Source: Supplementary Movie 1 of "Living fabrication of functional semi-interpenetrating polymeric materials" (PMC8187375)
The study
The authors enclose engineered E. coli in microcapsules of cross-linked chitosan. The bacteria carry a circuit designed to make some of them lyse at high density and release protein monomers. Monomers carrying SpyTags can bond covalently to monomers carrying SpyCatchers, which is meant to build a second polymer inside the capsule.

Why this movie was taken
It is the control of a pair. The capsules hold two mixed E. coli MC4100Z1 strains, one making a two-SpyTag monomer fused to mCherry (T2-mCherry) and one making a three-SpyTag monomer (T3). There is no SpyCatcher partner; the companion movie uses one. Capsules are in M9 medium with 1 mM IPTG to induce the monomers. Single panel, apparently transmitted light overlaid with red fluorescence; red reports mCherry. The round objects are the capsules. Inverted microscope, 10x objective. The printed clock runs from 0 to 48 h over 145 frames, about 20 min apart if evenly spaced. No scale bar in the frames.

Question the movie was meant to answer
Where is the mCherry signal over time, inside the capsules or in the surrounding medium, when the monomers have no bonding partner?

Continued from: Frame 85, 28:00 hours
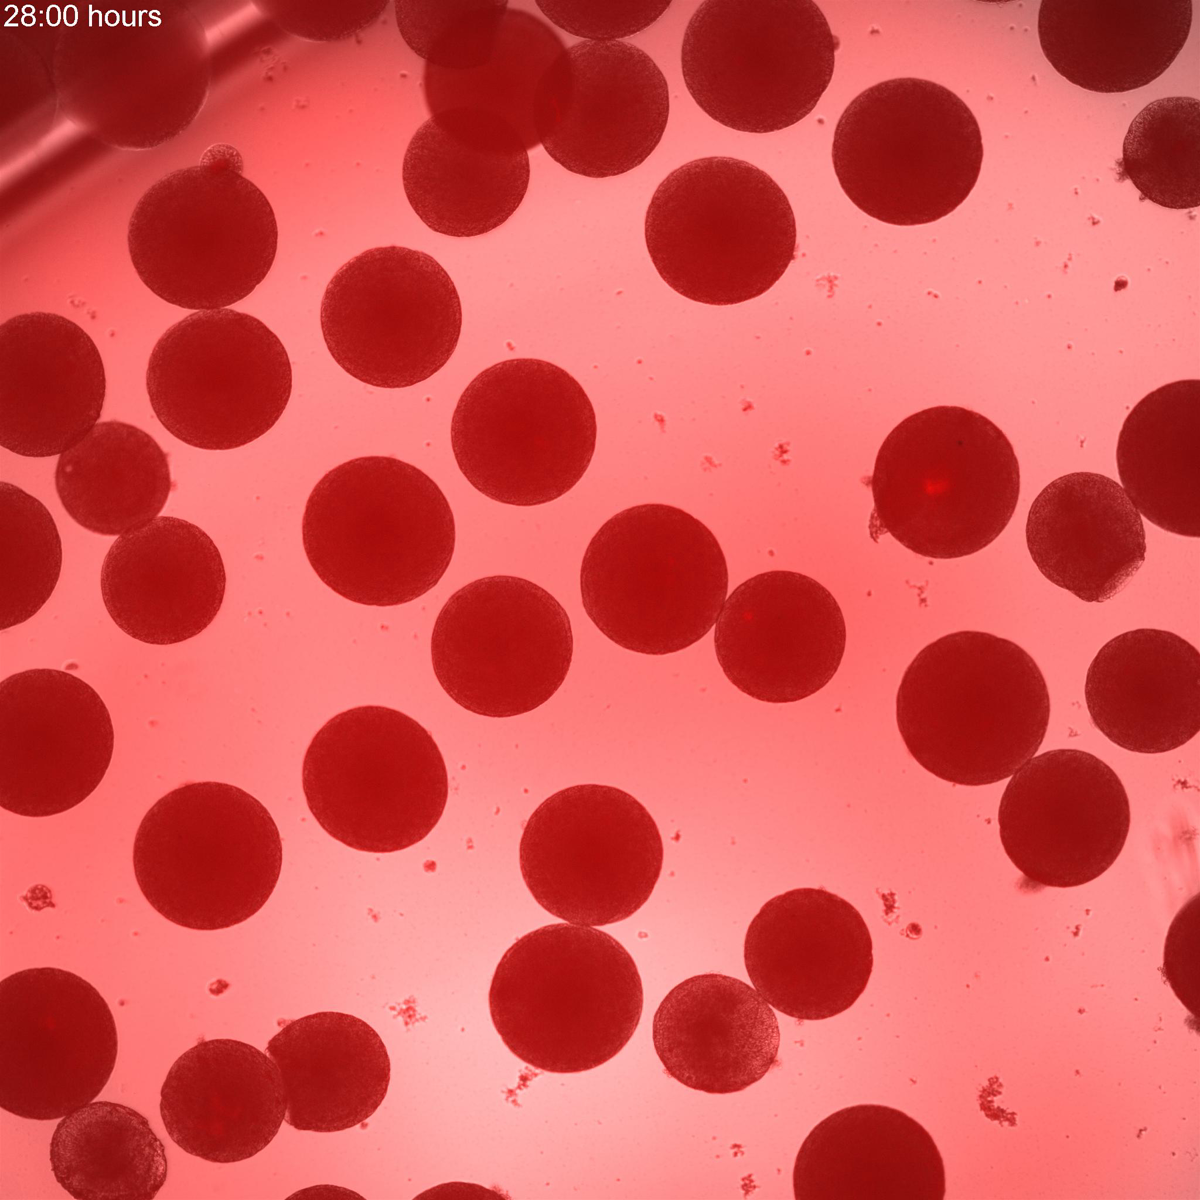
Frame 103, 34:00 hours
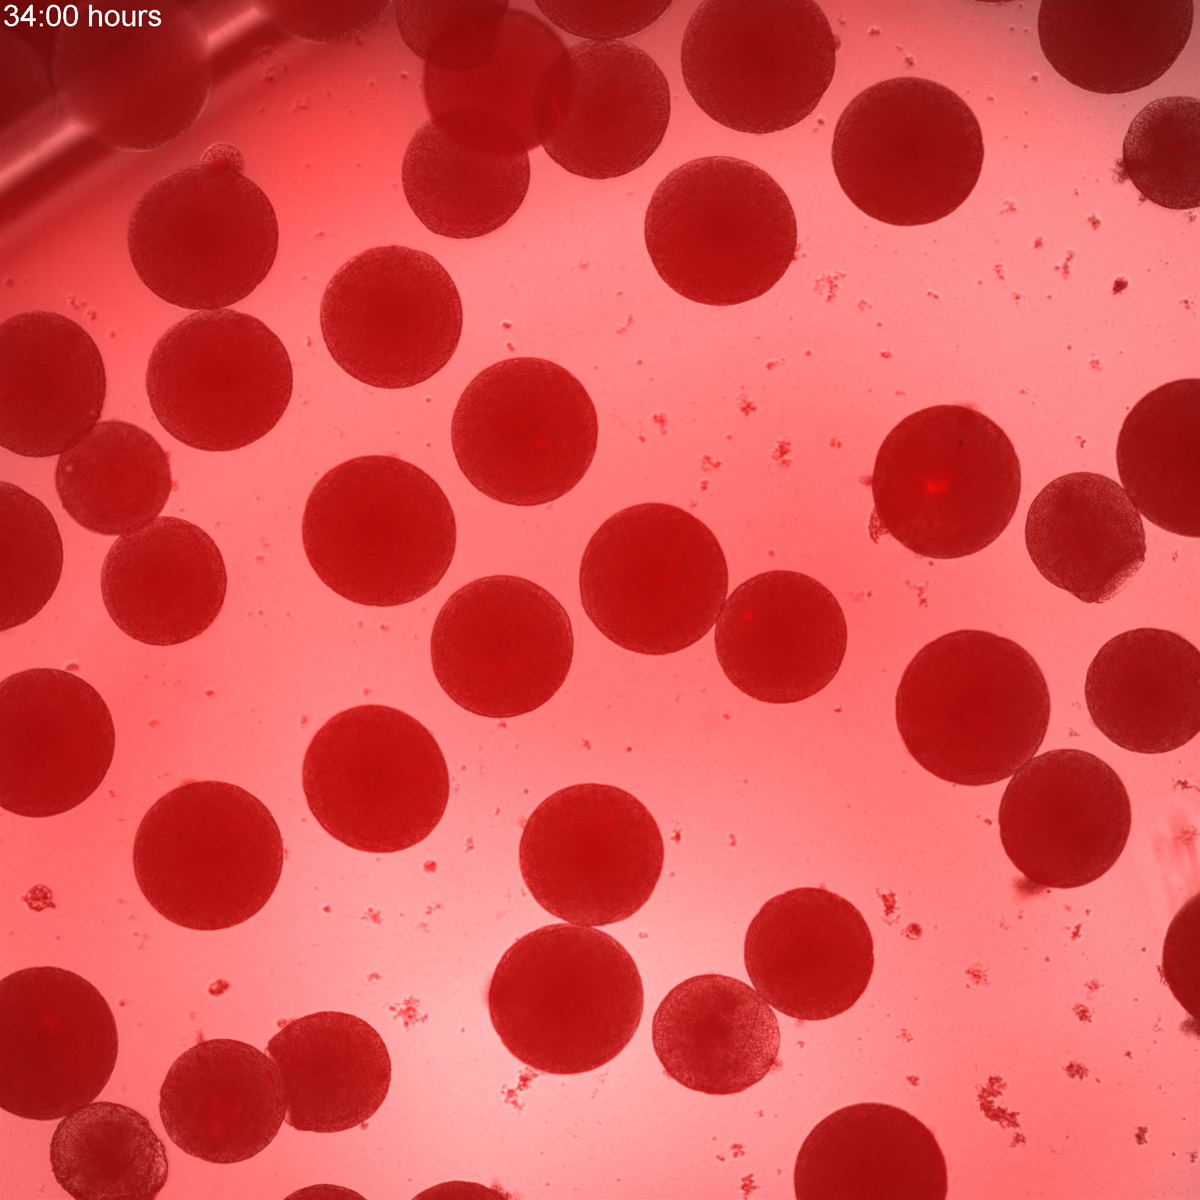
The encapsulated culture is near a plateau, with T2-mCherry still creeping up. The capsules redden a little more, gradually and mostly evenly, while the medium hardly changes, partly because the display is at its limit over most of it. Some synthesis or mCherry maturation probably continues, but the glow of the surrounding medium could also contribute, so this is not evidence of retention.

The chitosan gel goes on widening, by about another 0.9% in every capsule followed. This could be slow relaxation as medium chemistry shifts, or contents pushing outward. It gives no sign of squeezing, and the capsules remain intact and opaque.

Outside, more flecks appear and small ones enlarge in place between capsules, some spreading from a point into branched tufts. That form fits microcolonies of escaped bacteria better than passive debris, although aggregation may add to them. The first fuzzy rim patch keeps enlarging, and a faint second one emerges on another capsule toward 34 h, as expected if cells are growing out through local weak points. Larger, older clumps change little, perhaps limited by nutrients.

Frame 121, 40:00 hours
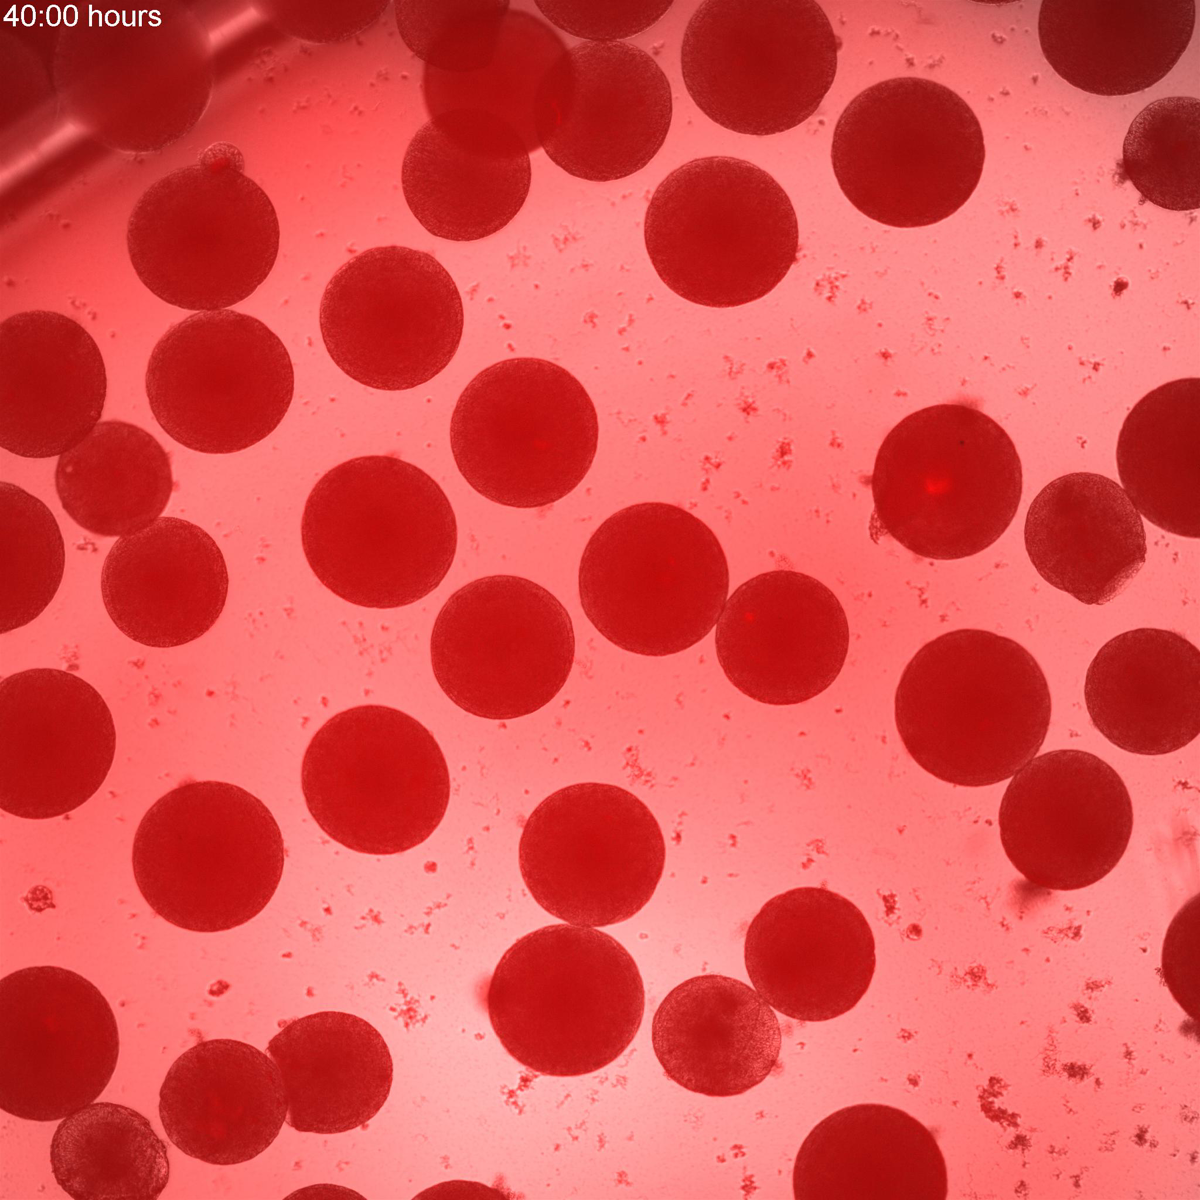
Escaped bacteria now appear to be the most visibly active part of the system. Many new flecks appear between capsules and small ones widen where they lie, more than in the previous six hours, which fits microcolonies seeded by continuing escape or by dispersal from older clumps. Toward 40 h loose, thread-like tangles join them, so settling aggregates of cells and lysis debris could also contribute. Fuzzy patches enlarge at the rims of a few capsules, one of them from barely visible to prominent within these six hours, perhaps bacteria growing on the chitosan or emerging through weak points, though no capsule visibly ruptures.

Inside, the culture stays near its plateau: the capsules remain opaque and redden only marginally. T2-mCherry remains abundant throughout the medium, as expected for unlinked monomer, but display saturation and the outside colonies make any continuing release hard to measure.

The gel widens by roughly another 1%, at much the same slow pace as before. Changing medium chemistry or internal pressure could cause it.

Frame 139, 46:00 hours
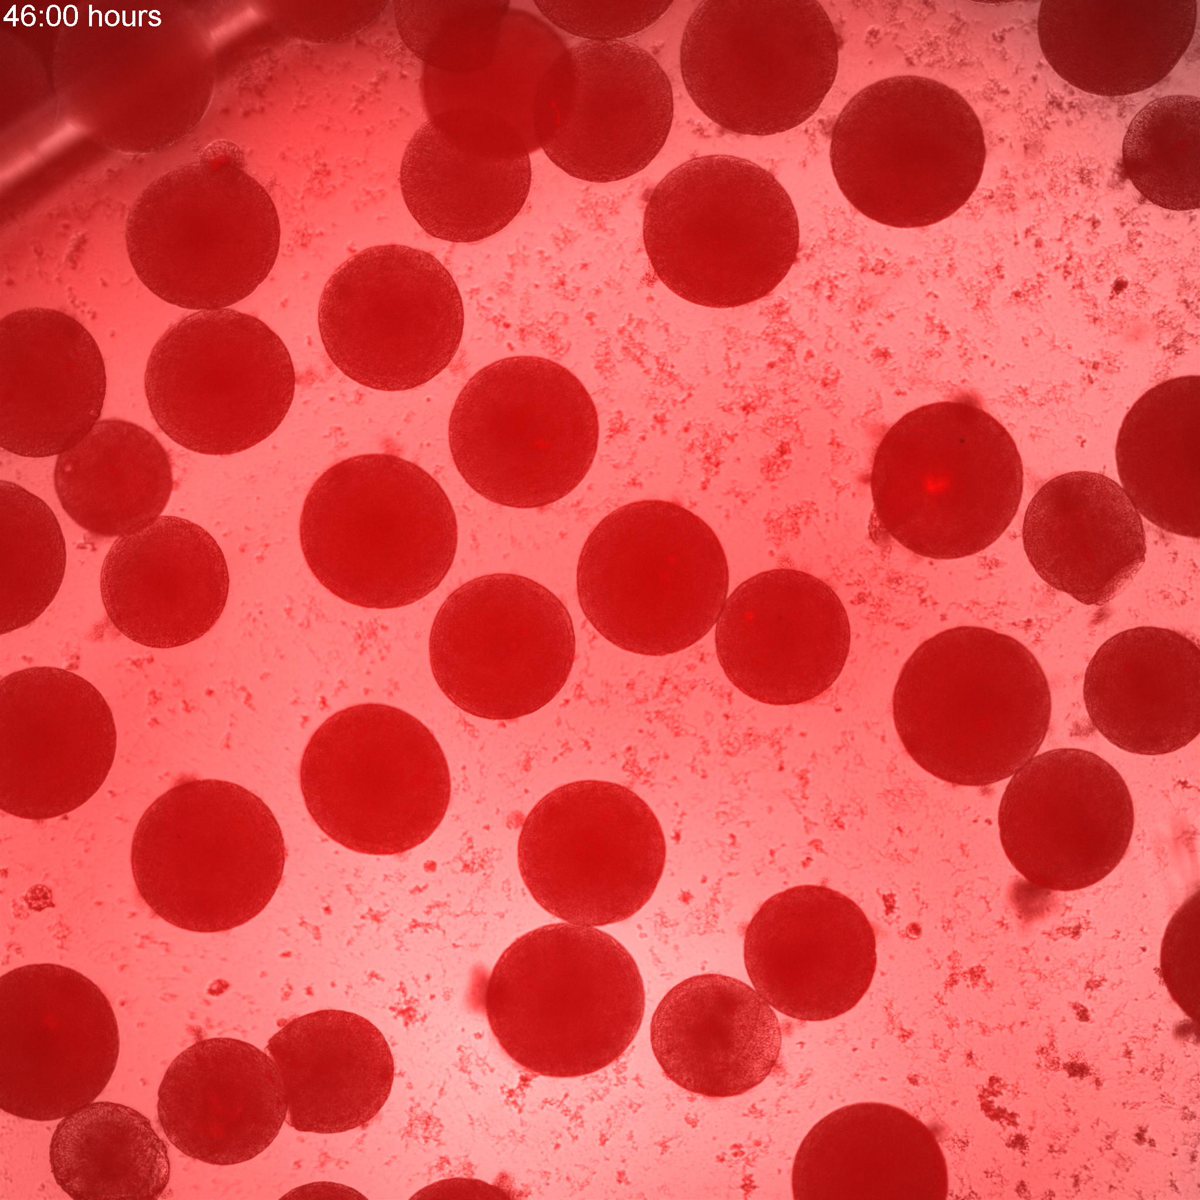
Cells outside the capsules now accumulate much faster, and loose aggregates cover much of the well floor. The increase is gradual to about 41:20, then abrupt: between 41:40 and 42:00 the covered floor among the middle capsules grows by nearly half, and by about 43:40 the surge eases to a slower build-up. Whole skeins of thread-like material appear between one frame and the next, some blurred before they come to rest. Division alone is unlikely to do this in an old M9 culture, so settling of suspended filaments, chains or clumps, perhaps bridged by lysis debris or shed chitosan, probably drives the surge, while escaped bacteria still dividing add to it. Fuzzy patches at several capsule rims also enlarge, possible escape sites, although no capsule bursts or empties.

T2-mCherry stays abundant inside and outside with little further change. Because the medium reddened long before this outgrowth, the evidence for monomer release from capsules stands, but late signal may include outside producers. The gel widens a little over 1%, continuing its slow relaxation.

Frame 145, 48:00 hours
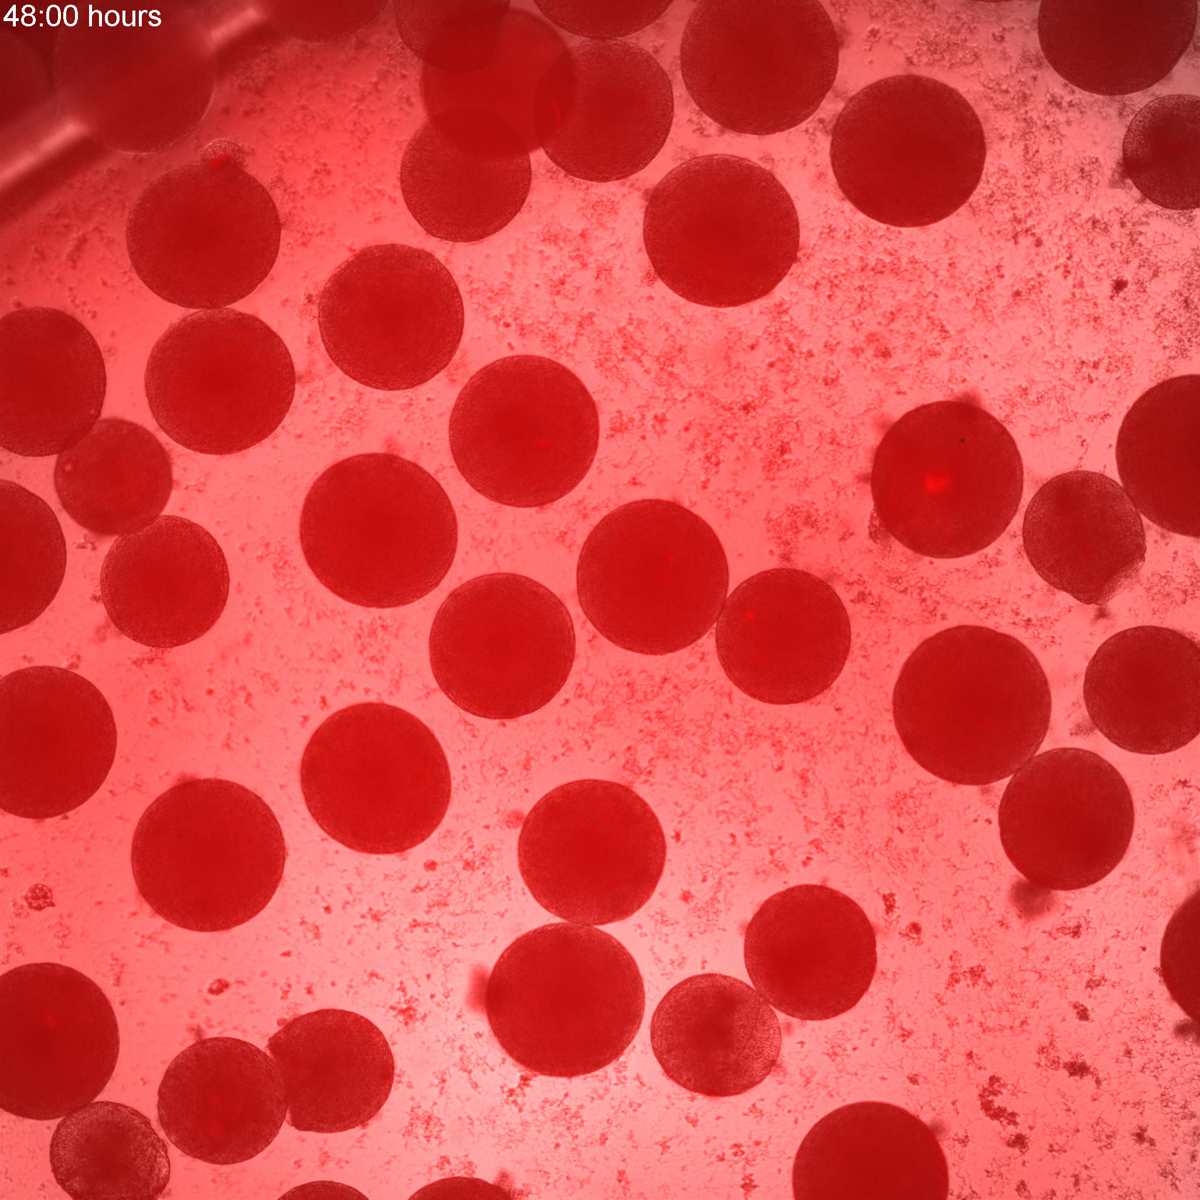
Cells outside the capsules keep accumulating to the end, gradually joining scattered aggregates into a finer, more continuous layer on the well floor. It stays densest among the upper capsules and spreads through the gaps toward the middle, while older clumps and the fuzzy rim patches barely change. New material filling the spaces between clumps fits division of escaped bacteria plus settling of suspended cells, and lysis debris could add to it. The layer now scatters enough light to dim the medium locally, so that dimming need not mean loss of mCherry.

The capsules remain intact and opaque, with no clear change in mCherry. They are still widening, by about 0.4% of diameter in two hours, close to the pace of the preceding hours, so the gel has not reached a new steady size.

Over 48 h, T2-mCherry without a SpyCatcher partner came to fill the medium well before this outgrowth, as expected if unlinked monomer crosses the chitosan mesh. Some signal also lies over the capsules, but how much is inside cannot be separated from surrounding glow, so judging what bonding retains requires the companion movie.

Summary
The chitosan capsules act as porous culture chambers that hold back most cells while letting soluble molecules exchange. Over the first 3–4 h the bacteria multiply inside and the gel tightens around them, turning most capsules nearly opaque. mCherry becomes noticeable from about 4 h, over capsules and medium together. From about 8 h the medium reddens quickly, even far from capsules, so T2-mCherry is getting out. The probable source is partial lysis in the dense population while survivors keep producing, though lysis is never resolved.

Meanwhile the gel contracts, losing about 14% of its diameter by 11:40 and nearly 17% at its smallest, some 40% of its volume. Contraction ends by about 17 h, yet mCherry keeps rising, at about half the earlier rate, so diffusion through the mesh must contribute to release. mCherry then approaches a plateau, partly hidden by display saturation, and from about 22 h every capsule followed slowly widens. Outside, a few clumps grow from 6–12 h, fuzzy patches emerge at some capsule rims from about 17 h, small colonies multiply after 22 h, and from about 42 h loose aggregates abruptly cover much of the well floor. No capsule visibly bursts.

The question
Without a bonding partner, mCherry fills the surrounding medium, and signal also lies over the capsules. The movie answers the question partly. Release is clear: the medium shows only background at 0 h, is distinctly red at 11:40 and strongly red by 16 h, before most of the growth outside. How much mCherry stays inside is unclear, because dense cells absorb and scatter light, fluorescent medium glows above and below each capsule, and the overlay saturates. Intracellular mCherry is also indistinguishable from released monomer. After 42 h, outside cells may add signal. The companion movie with SpyCatcher supports the bonding explanation: at 8 h its capsules have gained somewhat more red than their medium, whereas here they gained less, and by 16 h its capsules fill the display while these do not. Its medium saturates early, so the retained fraction cannot be calculated.

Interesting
1. The capsules shrink, then recover about 4.5% of their smallest diameter by 48 h. I am confident of both. In the companion, capsules shrink equally for two hours, then only about half as much, and also recover slightly. An early response to the medium may therefore be shared, while a bonded second polymer, or other differences between cultures, may resist later collapse. Chitosan gels respond to pH and ionic strength (PMC11767700). Tracking pH alongside diameter, with cell-free capsules and non-lysing strains, would test this.

2. Material outside stays sparse for over a day, then cover surges within about two hours near 42 h, with whole thread-like tangles appearing between frames. The surge is certain; its identity is not. Settling filaments or chains of cells seem likelier than division alone. Similar chitosan capsules leaked about 0.2% of their *E. coli* in 24 h (PMC9256712), so escape is expected. High-magnification live/dead imaging, plating and circuit sequencing would separate escaped cells, lysis-evading variants and debris.

3. A few small or creased capsules remain paler and grainier throughout. This difference is clear, but its cause is a guess: shorter light paths, fewer starting cells, or leaky walls. Sorting capsules by size and damage, then measuring cell counts and dextran permeability, would test this.

